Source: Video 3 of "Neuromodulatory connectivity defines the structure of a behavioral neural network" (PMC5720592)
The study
The authors genetically target neurons that carry receptors for hormones released around pupal ecdysis, the series of body movements made during the molt at the pupal stage. They silence, activate or image these neurons and record the behavior.

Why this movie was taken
It compares silencing of two neuron groups, those expressing the CCAP receptor (CCAP-R) and those expressing the Bursicon receptor (Rickets, Rk). Silencing uses two copies of UAS-Kir2.1, a potassium channel that suppresses neuronal activity, switched on by a temperature shift to 31°C at the wandering third larval instar. Three pupae lie side by side inside their puparia: left, CCAPR-Gal4>UAS-Kir2.1; middle, UAS-Kir2.1 control with no driver; right, RK-Gal4>UAS-Kir2.1. By the general methods, pupae are chosen after an air bubble has appeared in the abdomen, coated in halocarbon oil and water for transparency, and filmed from the ventral side through a stereomicroscope. No fluorescent marker; colors are natural. Playback is 20X real time; no clock or scale bar is visible in the frames supplied.

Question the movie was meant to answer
Does silencing either neuron group change the pupa's movements or body appearance compared with the control, and if so how?

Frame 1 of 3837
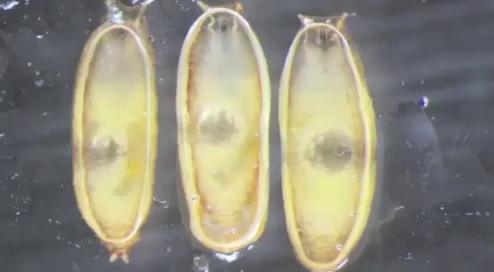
Three *Drosophila* animals lie inside their puparia, the hardened larval cuticle, each still carrying its abdominal gas bubble and showing no everted head, so all appear to be at the stage before pupal ecdysis. The bubble is the dark patch at mid-body. Head ends point toward the horn-like anterior spiracles, and dark larval mouthparts remain there in the control and the RK animal. The opaque yellow interior is probably mostly fat body; the darker patch beside the CCAPR animal's bubble may be gut. The control's posterior tip looks clearer, possibly a small gap or fluid, but one frame cannot establish withdrawal.

From other work, ecdysis-triggering hormone activates peptidergic neurons, including those releasing CCAP and Bursicon. Downstream circuits then drive ordered abdominal contractions that shift the bubble, detach the old cuticle, push out the head, and extend the legs and wings. Here, Kir2.1 should hyperpolarize cells expressing the CCAP receptor or Rickets, making them less likely to fire, while the driverless control should keep its circuit intact. The test is which steps fail: starting movements, changing between phases, or generating the force that reshapes the body. A still frame cannot show motor activity, and the differing bubble positions do not yet indicate a silencing effect.

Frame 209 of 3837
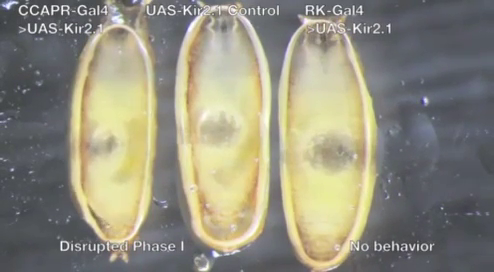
The CCAPR-silenced pupa is the first to move, and it is probably starting to push out its abdominal gas. Its bubble stays steady for most of the interval, then loses roughly a third of its visible area and moves slightly headward. At the same moment the posterior flank on the bubble's side pulls in from the puparial wall, opening a dark crescent near the tail. A contraction that squeezes the abdomen from one side, passing gas into the space behind it, would explain both changes, so some motor output survives Kir2.1 expression in CCAP-R neurons. In other work, Phase I (pre-ecdysis) begins with bubble displacement and alternating rolling contractions along the sides of the abdomen (PMC4581697), and this is probably such a start. The authors' caption calls this animal's Phase I disrupted, but one inward pull cannot show how its pattern is abnormal.

The control and RK animals show no comparable contraction or bubble shift. Because the intact control is also quiet, the RK animal's stillness does not yet show a block; the control may simply not have started.

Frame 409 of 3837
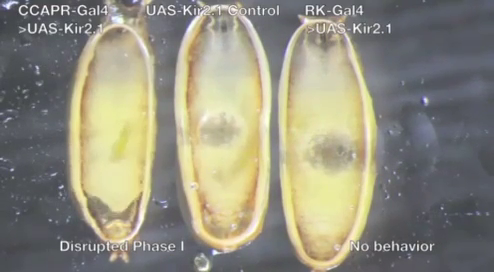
The CCAPR-silenced pupa finishes expelling its abdominal gas and its tail is pulled away from the end of its puparium. The bubble shrinks to nothing within about 70 frames while the flank crescent abruptly widens into a clear space across the whole posterior end, and the greenish structure, probably gut, swings inward and shifts headward. This fits Phase I in other work, in which the first movements push the bubble out into the puparium (PMC8331185), so the step survives Kir2.1 in CCAP-R neurons.

Once the space is open, the tail does not rest. First the flank facing the control is drawn up, then the opposite one, and the side changes several times before the interval ends with both flanks drawn in around a blunt central lobe. Muscles on the two sides are therefore taking turns, as in rolling contractions. Normal Phase I also includes two-sided lifts of the posterior abdomen (PMC8331185), and these are hard to find here, though without an active control this is only a hint of disruption. The head has not everted.

The control and RK animals remain still with their bubbles in place, so RK silencing still cannot be judged.

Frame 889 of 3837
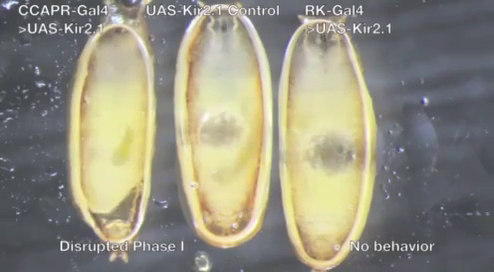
The CCAPR-silenced pupa keeps contracting its abdomen, but this moves it no further from the tail of its puparium. Its posterior flanks are drawn up in turn, one side and then the other, and the leading side changes about a dozen times in this interval. As one flank rises the other usually sags back, so the posterior gas space is pushed from side to side while its total size stays the same and the gut shifts only slightly. Muscles on the two sides are therefore driven in opposition, and circuits for left-right output retain function when CCAP-R neurons are silenced.

Alternation belongs to normal Phase I, where rolling contractions pass along one side at a time, but they normally accompany a two-sided lift that holds the posterior segments compressed (PMC8331185). Here the two flanks rise together only occasionally, so the lift is probably weak or poorly coordinated. The bouts also come further apart than at the start, roughly every 60 frames rather than every 40. The head remains uneverted, and Phase I might simply be unfinished.

The control and RK animals still keep their bubbles in place, so the control offers no timing reference yet.

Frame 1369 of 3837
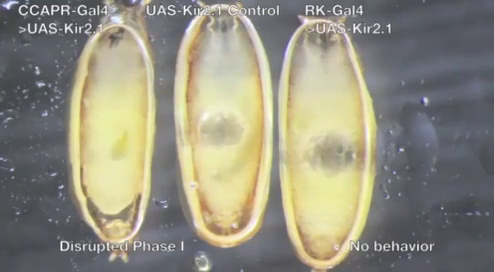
The CCAPR-silenced pupa is still swinging its tail from flank to flank and makes almost no progress toward the head. Strong one-sided pulls continue throughout, first on the control-facing flank, later on the other, which opens a thin gap further along that side, with rounder, nearly symmetrical shapes between them. The pulls are beginning to weaken, however, and the bouts are spaced more widely than at the start. The tail tip stays at nearly the same level, and only the flank spaces enlarge slightly. Posterior muscles therefore remain driven, but with less force and without a sustained two-sided lift.

At the head end, the dark larval mouthparts come into view abruptly partway through, as the flank away from the control is strongly drawn in, and they stay visible. Pressure from that contraction probably shifted them toward the ventral surface, so some force may reach the front, although a small roll of the animal could also expose them. The translucent front of the body keeps its shape, with no everted head, so this is not evidence of ecdysis proper. Continued output without progression still fits a coordination defect.

The control and RK animals keep their bubbles in place, leaving RK silencing untested against an active control.

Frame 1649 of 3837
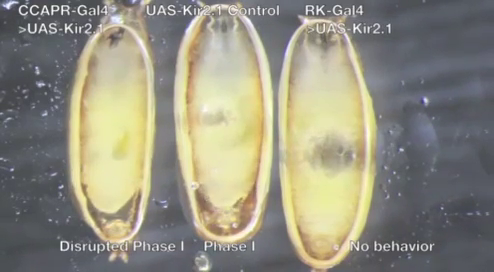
The control has now started Phase I, giving the movie its first intact reference. Its bubble holds steady until about frame 1580, then shrinks quickly and shifts headward. A dark space opens beside the tail first on the RK-facing flank, and within about 20 frames on both flanks, then spreads around the tail. Abdominal muscles are probably squeezing gas out of the body and back to the tail, lifting the posterior end off the puparium. The CCAPR-silenced pupa went through the same sequence, also beginning on one flank, so a one-sided start is not itself abnormal and gas expulsion appears to survive silencing of CCAP-R neurons. Its earlier start may only reflect a difference in age. The control's two flanks soon rise together, though, whereas the silenced animal's have alternated almost from the beginning.

The CCAPR animal's tail still tilts, with one flank and then the other more withdrawn, but the body gains almost no ground headward. Its defect therefore probably lies in patterning or progression, not in starting.

The RK animal keeps its bubble and tail unchanged, as its "No behavior" caption states. With the control now active, this fits a failure to initiate, though the control has only just begun and a late start remains possible.

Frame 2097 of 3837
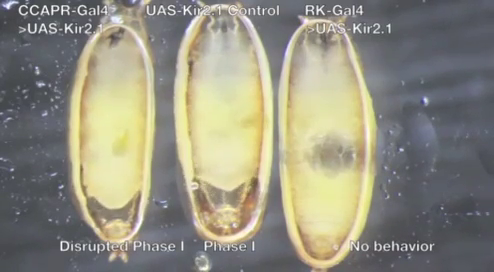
The control is running Phase I as a steady series of lifts. The last of its bubble disappears early, the tail is drawn well clear of the puparium's end, and from then on it holds about the same withdrawal while pulling up again roughly every 30 to 40 frames. The two flanks mostly rise together, with smaller left-right tilts added, and the pulls grow stronger with time. This matches Phase I in other work, a sustained two-sided compression of the posterior abdomen with alternating rolling contractions (PMC8331185). Pale strands span the gap, probably linings of the larval tracheae being drawn out as the body lifts. A dark slit opens along the flank near the head and flickers in width, so gas is probably being worked forward. The head has not everted.

The CCAPR-silenced pupa differs in pattern, not just vigor. Its flanks are pulled up in opposition rather than together, it changes sides only every 100 frames or so, and its pulls are fading although it started much earlier. That points to a lift that is not coordinated between the two sides, rather than simply an unfinished Phase I.

The RK-silenced animal keeps its bubble and tail in place, increasingly consistent with failed initiation, although a later developmental age is not excluded.

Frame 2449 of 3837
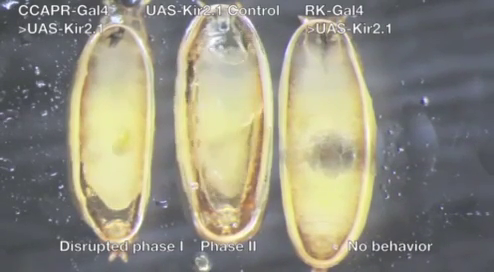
The control has switched from Phase I to ecdysis proper, as its "Phase II" caption states. The two-sided lifts continue until about frame 2390, then give way abruptly to whole-body swings. The tail leans first one way and then the other, a full cycle taking only about 20 frames, while the abdomen narrows and clear space opens along its flanks. Swings of this kind compress one side of the body from tail to head, pressing hemolymph forward in other work (PMC8331185). The rounded pale edge that appears on one flank and then the other with the first swings is probably a wing margin, uncovered as the abdomen bends away from it.

At the front, the body pulls back from the larval mouthparts, and glistening transparent folds fill the space left behind, probably larval cuticle coming loose. The body's front edge is still withdrawn at the end of the interval, so the head has not yet everted; the pressure to do it is only now building.

The CCAPR-silenced pupa only tilts its tail, more weakly than before, despite starting first. This supports a failed transition out of Phase I. The RK-silenced animal remains still with its bubble intact.

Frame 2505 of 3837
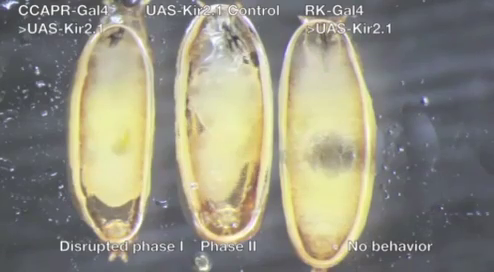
The control is now probably everting its head. As the side-to-side swings of Phase II continue, the larval mouthparts are thrown abruptly toward the RK-facing side at about frame 2479, and pale tissue then begins to fill the space behind them that had held only crumpled, transparent cuticle. The space narrows from behind, as expected if the head is being pushed out of the body. In other work, head eversion follows the start of swinging within one to two minutes (PMC4581697), driven by compression waves that raise pressure at the front (PMC8331185). The beginning of the pushed-out head can be made out, but not yet a complete outline.

The pale rounded edge shows on the RK-facing flank, then the CCAPR-facing flank, then the RK-facing flank again, becomes an arc across the body, and ends on the CCAPR-facing side, while the tail swings and the flank gaps open and close. It is probably the free margin of the wings, uncovered on each side in turn as left and right muscles contract alternately. The body ends broad again, so each narrowing is transient.

The CCAPR-silenced pupa only reshapes its tail, ending with both flanks drawn in, without these whole-body swings. The RK-silenced animal is unchanged.

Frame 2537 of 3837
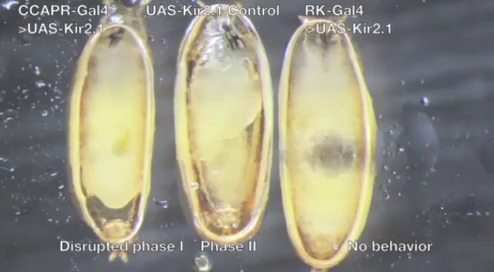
The control's head has now probably emerged. A translucent dome lies in front of the opaque thorax, with the larval mouthparts resting against its RK-facing side and dark gas pockets marking the narrowing behind it. It is clearest early in the interval and partly hidden by glistening cuticle folds later.

Behind it, the abdomen completes one reversal of its Phase II swing, probably because contraction switches from the CCAPR-facing to the RK-facing muscles. The pale edge and the open posterior gap first lie on opposite flanks and hold there. They then trade sides abruptly, so the abdomen bends toward whichever flank shows the edge. On the RK-facing side the edge then shifts headward and lengthens into an arc. The edge is best read as the wing margin: compression passing from tail to head along that flank, as described for these swings in other work (PMC8331185), would draw the wing forward and bare more of its border.

The CCAPR-silenced pupa only rounds its tail between slightly indented flanks. Some muscle drive remains, but without alternating whole-body swings. The RK-silenced animal is unchanged, its bubble in place, still consistent with failed initiation.

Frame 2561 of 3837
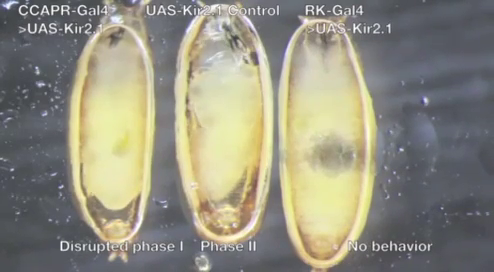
The control pupa completes another Phase II reversal, this time from its RK-facing side to its CCAPR-facing side, so the two sides are taking turns. The pale edge first becomes an arc across the body, with the abdomen narrow and clear of both flanks. The tail then swings toward the CCAPR-facing wall, closing that gap and opening one opposite, while the edge shortens on the CCAPR-facing flank. Because the edge keeps roughly the same body level throughout, it behaves as a fixed margin, probably of the wings, uncovered by the bending abdomen.

As the swing finishes, the mouthparts shift abruptly toward the RK-facing wall and slightly tailward among clear folds, and a dark pocket opens beside the neck on that side. The body in front is therefore swung along with the abdomen, and pressure from behind is probably helping slide larval cuticle off the translucent head.

The CCAPR-silenced pupa only opens a thin gap along its flank away from the control, a local contraction without a whole-body swing. The RK-silenced animal is unchanged.

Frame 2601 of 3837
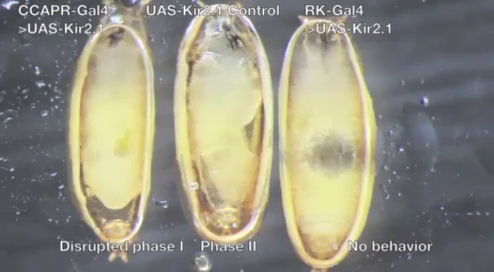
The control pupa completes another Phase II half-cycle, with contraction probably passing from its CCAPR-facing to its RK-facing muscles. The CCAPR-facing flank first deepens into a notch. The tail then swings abruptly toward the RK-facing wall, opening a gap behind the opposite flank, and more slowly the wing margin climbs headward along the RK-facing side until that flank pulls into a mirror-image notch. The tail bends before the mid-body flank does, which fits a compression travelling from tail to head beneath the wing and pressing hemolymph forward. The swings have also slowed: a full cycle now takes about 60 frames, against about 20 when Phase II began. In other work swings slow once the head is out (PMC8331185), so this agrees with eversion being complete.

The mouthparts return toward the midline and headward across the translucent head, so their earlier tailward shift was at least partly reversible and is weak evidence that cuticle was sliding off.

The CCAPR-silenced pupa keeps its withdrawn tail and thin flank gap, with no comparable swing. The RK-silenced animal remains still, its bubble intact.

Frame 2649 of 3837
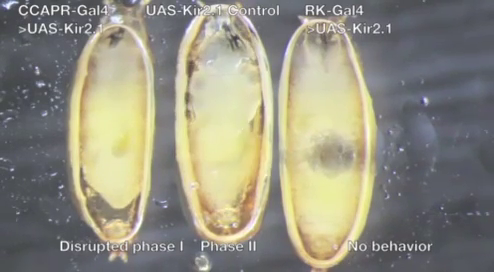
The control pupa keeps up its Phase II swings, and the bend seems to start at the tail and reach the mid-body later. The RK-facing notch first opens out as the abdomen narrows, with gaps along both flanks. The tail then swings to the CCAPR-facing wall, yet the notch re-forms on the RK-facing flank before the abdomen broadens and the gaps shrink. The tail is still alternating regularly; the notch may be the last of the RK-side contraction passing forward while the tail has already begun the opposite swing. Relaxation and hemolymph returning tailward would explain the broadening.

While the abdomen is narrow, the pale edge shows as a continuous, scalloped arc: two rounded wing margins with a small lobe between them, probably leg tips, and the abdomen withdrawn behind them. At the front, the everted head is now outlined as a translucent dome with a pale border, the mouthparts lying against it. Dark pockets open along the CCAPR-facing flank beside the neck and thorax, probably gas displaced forward between body and case.

The CCAPR-silenced pupa tilts its tail, enlarging the gap on the flank away from the control, without whole-body swings. The RK-silenced animal remains still.

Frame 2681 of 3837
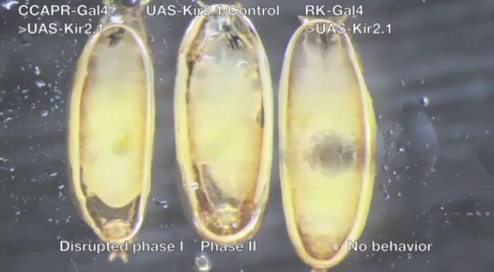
The control pupa makes another Phase II swing, now toward its RK-facing side, so the tail continues to alternate. The RK-facing notch vanishes first as both posterior flanks draw in. The tail then moves quickly to the RK-facing wall, probably pulled by muscles on that side, and the gap opposite holds open while a small notch slowly returns. The notch re-forms at nearly the same body level, just behind the wing margin, so the fixed edge of the wing helps define where it shows.

In the open gap, a pale line borders a translucent sheet running tailward from the CCAPR-facing flank. This is probably larval cuticle or tracheal lining left behind as the abdomen pulls away; in other work the swings extrude the larval tracheal linings and lay them on the puparium wall (PMC8331185).

The CCAPR-silenced pupa only relaxes its tilted tail into a broad, rounded end, without a whole-body swing. The RK-silenced animal remains still with its bubble in place.

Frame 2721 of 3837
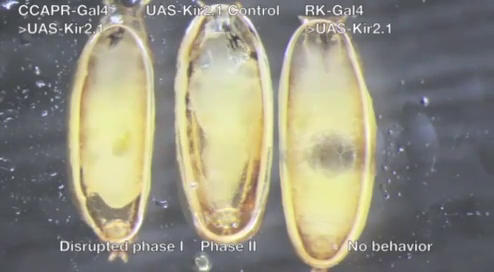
The control pupa completes another full Phase II half-cycle, with the drive probably passing from its RK-facing to its CCAPR-facing muscles. Both posterior flanks draw in first, so the abdomen narrows at the midline. The tail then swings quickly to the CCAPR-facing wall and holds there, leaving a gap opposite. Finally it returns toward the midline as the CCAPR-facing flank pulls into a long notch. This repeats the earlier order of narrowing, swing and hold, suggesting that co-contraction of both sides may precede each switch.

During the narrowing, the pale edge spans the body as a scalloped arc, then shortens onto the CCAPR-facing flank at nearly the same level, as wing and leg margins would if uncovered by the moving abdomen. A dark pocket also opens beside the neck on the RK-facing side. Similar pockets have appeared there with earlier swings toward the CCAPR-facing side and closed again, so this is probably gas shifted as the whole body sways, not a lasting separation from the case. The translucent head stands out in front of it.

The CCAPR-silenced pupa only indents its tail slightly on the flank away from the control. The RK-silenced animal remains still.

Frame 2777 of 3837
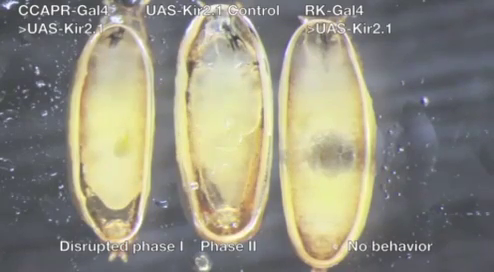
The control pupa completes another Phase II half-cycle, with contraction probably switching from its CCAPR-facing to its RK-facing muscles. The CCAPR-facing notch fades first and the posterior flanks draw in. A scalloped edge then appears abruptly across mid-body and persists, before fading to a short margin on the RK-facing flank as a gap opens beside the tail on the CCAPR-facing side.

This is the clearest view yet of the appendages: a lobed, translucent midline projection between two rounded lateral margins, the arrangement expected of leg tips lying between the wings. The leg tips reach only a little beyond the wing margins. The abdomen probably sinks away beneath them while contracted, then swells back against them and hides the edge. The translucent head with its pale border is visible at the same time, so head and appendages are all outside, as expected if hemolymph pressure is doing its work.

The CCAPR-silenced pupa only lengthens the thin gap on its flank away from the control, with no such appendage margin visible. The RK-silenced animal remains still, its bubble intact.

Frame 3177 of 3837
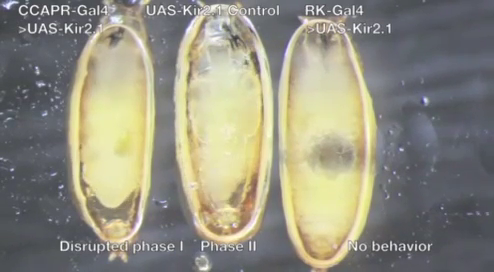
The control pupa stays in Phase II, still swinging its abdomen from side to side, now slowly, with a full cycle taking roughly 60 to 130 frames. At intervals the abdomen sinks away from both flanks and exposes two rounded wing margins with leg tips between them, then swells back and hides most of them. The wings and legs are now unmistakable.

From one exposure to the next, the wing margins and leg tips both lie further tailward, by about 4% of the puparium's length over the interval. They move together, and the front of the thorax shifts tailward too, so part of this is a shift of the whole body rather than growth of the legs alone. At the front, the translucent head stays outlined, and its middle begins to look yellower, probably because fat body is being pushed in from behind. Dark pockets beside the neck open on alternate sides with the swings.

The CCAPR-silenced pupa only redraws its tail flanks in small, widely spaced pulls; no appendages appear. The RK-silenced animal remains still, bubble intact, strengthening the case for failed initiation.

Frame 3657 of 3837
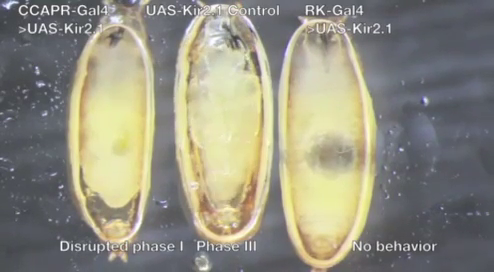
The control pupa has moved into the last phase of the program, as its caption changes to "Phase III" partway through, and its legs are visibly lengthening. About every 80 frames the abdomen draws in from both flanks and a bundle of leg tips stands out between the wings. Each time the tips reach further tailward, by about 7% of the puparium's length over the interval, while the wing margins move less than half as far. The legs therefore extend relative to the wings, as other work measured during this phase (PMC8331185), probably because hemolymph is pressed into them.

The swings do not stop at the phase boundary. The tail gap keeps changing sides through to the end, but the swings are smaller and the rounded wing margins now stay visible between bouts. At the front, the translucent head fills progressively with yellow tissue, probably fat body carried forward by the same pressure.

The CCAPR-silenced pupa makes only small, infrequent adjustments of its tail, with no appendages or change of phase, which fits drive that has faded without progression. The RK-silenced animal stays still with its bubble in place while the control reaches Phase III, having passed through the first two.

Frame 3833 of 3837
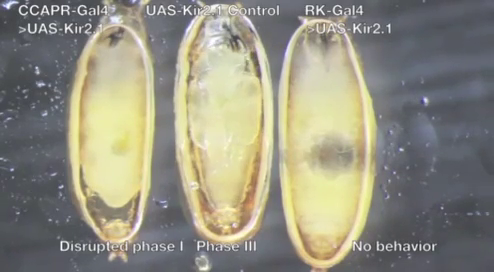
The control pupa, in Phase III, is squeezing its abdomen in repeated bouts that probably press hemolymph into its legs and wings. Twice, about 90 frames apart, the abdomen draws in from both flanks, and the rounded wing margins and a bundle of pale leg tips between and beyond them stand out sharply. Between these bouts the tail moves from the CCAPR-facing to the RK-facing wall and the leg tips flatten back into the abdominal surface; at the very end the abdomen swells and they fade again. Neither the wings nor the legs reach further tailward than before, so extension has probably slowed or finished. The recurring squeeze probably fits the compression half of the stretch-compression movements. The head, now largely filled with yellow tissue, stays everted.

The CCAPR-silenced pupa barely changes its tail and shows no appendages, ending the movie in Phase I. The RK-silenced animal never moves or loses its bubble. In these single animals, CCAP-R cells seem needed to coordinate and advance the program and Rk cells to start it. A younger or dead RK animal cannot be excluded, and because the CCAP-R driver also labels motor neurons and some lateral muscles (PMC8331185), weaker output could contribute in the CCAPR animal.

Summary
Pupal ecdysis depends on hormone-responsive circuits driving abdominal muscles in ordered phases. These move gas, free the body from old cuticle and press hemolymph into head and appendages. Frame numbers give timing here, since playback frame rate is not supplied.

All three animals began with abdominal bubbles (frame 1). The CCAPR-silenced pupa moved first, at about frame 200, and had lost its bubble by about 270, opening a tail space. It then pulled its tail flanks up in alternation, with bouts that grew weaker and rarer to the end. The control stayed quiet until about 1580, then expelled its gas and lifted its tail in regular, mostly two-sided pulls (Phase I). At about 2395 it switched abruptly to whole-body swings (Phase II). Its mouthparts were thrown aside at about 2479, and an everted, translucent head was visible by about 2514; the swings then slowed from about 20 frames per cycle to 60 or more. Phase III was captioned from about 3340. Leg tips extended past the wings, by about 11% of the puparium's length between 2759 and 3634, part of it a shift of the body. The RK-silenced animal kept its bubble and stayed still throughout.

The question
Yes, both silenced animals differ from the control, and in different ways. With CCAP-R neurons silenced, gas expulsion and tail contractions occur (frames 200–1649), but the flanks move in opposition (correlation about −0.5), where the control's Phase I flanks rise together (about +0.45, and the same in the intact animal of Video 1). Whole-body swings, head eversion and extended appendages never appear, even at 3833. This fits failed coordination and progression. With Rk neurons silenced, movement never exceeds the background level from frame 1 to the end, fitting failed initiation.

The movie clearly shows these outcomes but only partly answers why. Each group is one animal, and a younger or dead RK animal cannot be excluded. The CCAP-R driver also labels motor neurons to about half of the pupal muscles and some lateral muscles (PMC8331185), so Kir2.1 could weaken output directly as well as disrupt the circuit that orders it.

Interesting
1. The CCAPR-silenced pupa alternates its tail flanks instead of lifting both (270–1600). Two-sided lifting may need CCAP-R cells, while left-right alternation does not. The pattern difference is measured; the cause is a guess. Test with bilateral muscle calcium imaging while silencing CCAP-R interneurons and motor neurons separately.

2. Its side-to-side pulls shrink to about a third by the end, with no switch to Phase II. A similar fading of prolonged pre-ecdysis was reported after killing neurons that release CCAP and Bursicon (PMC4581697), so exhaustion may follow a missing phase switch. Test by activating CCAP neurons while their targets are silenced, and by checking whether the fading muscles still respond to direct stimulation.

3. The control's legs gain about 7% of the puparium's length between 3158 and 3634, more than twice the shift of the wing margins, while yellow tissue fills the head. The same squeezes may drive hemolymph both ways. Confidence is good for the legs, moderate for fat body in the head. Test by labelling leg epithelium and fat body and blocking abdominal contraction in Phase III.

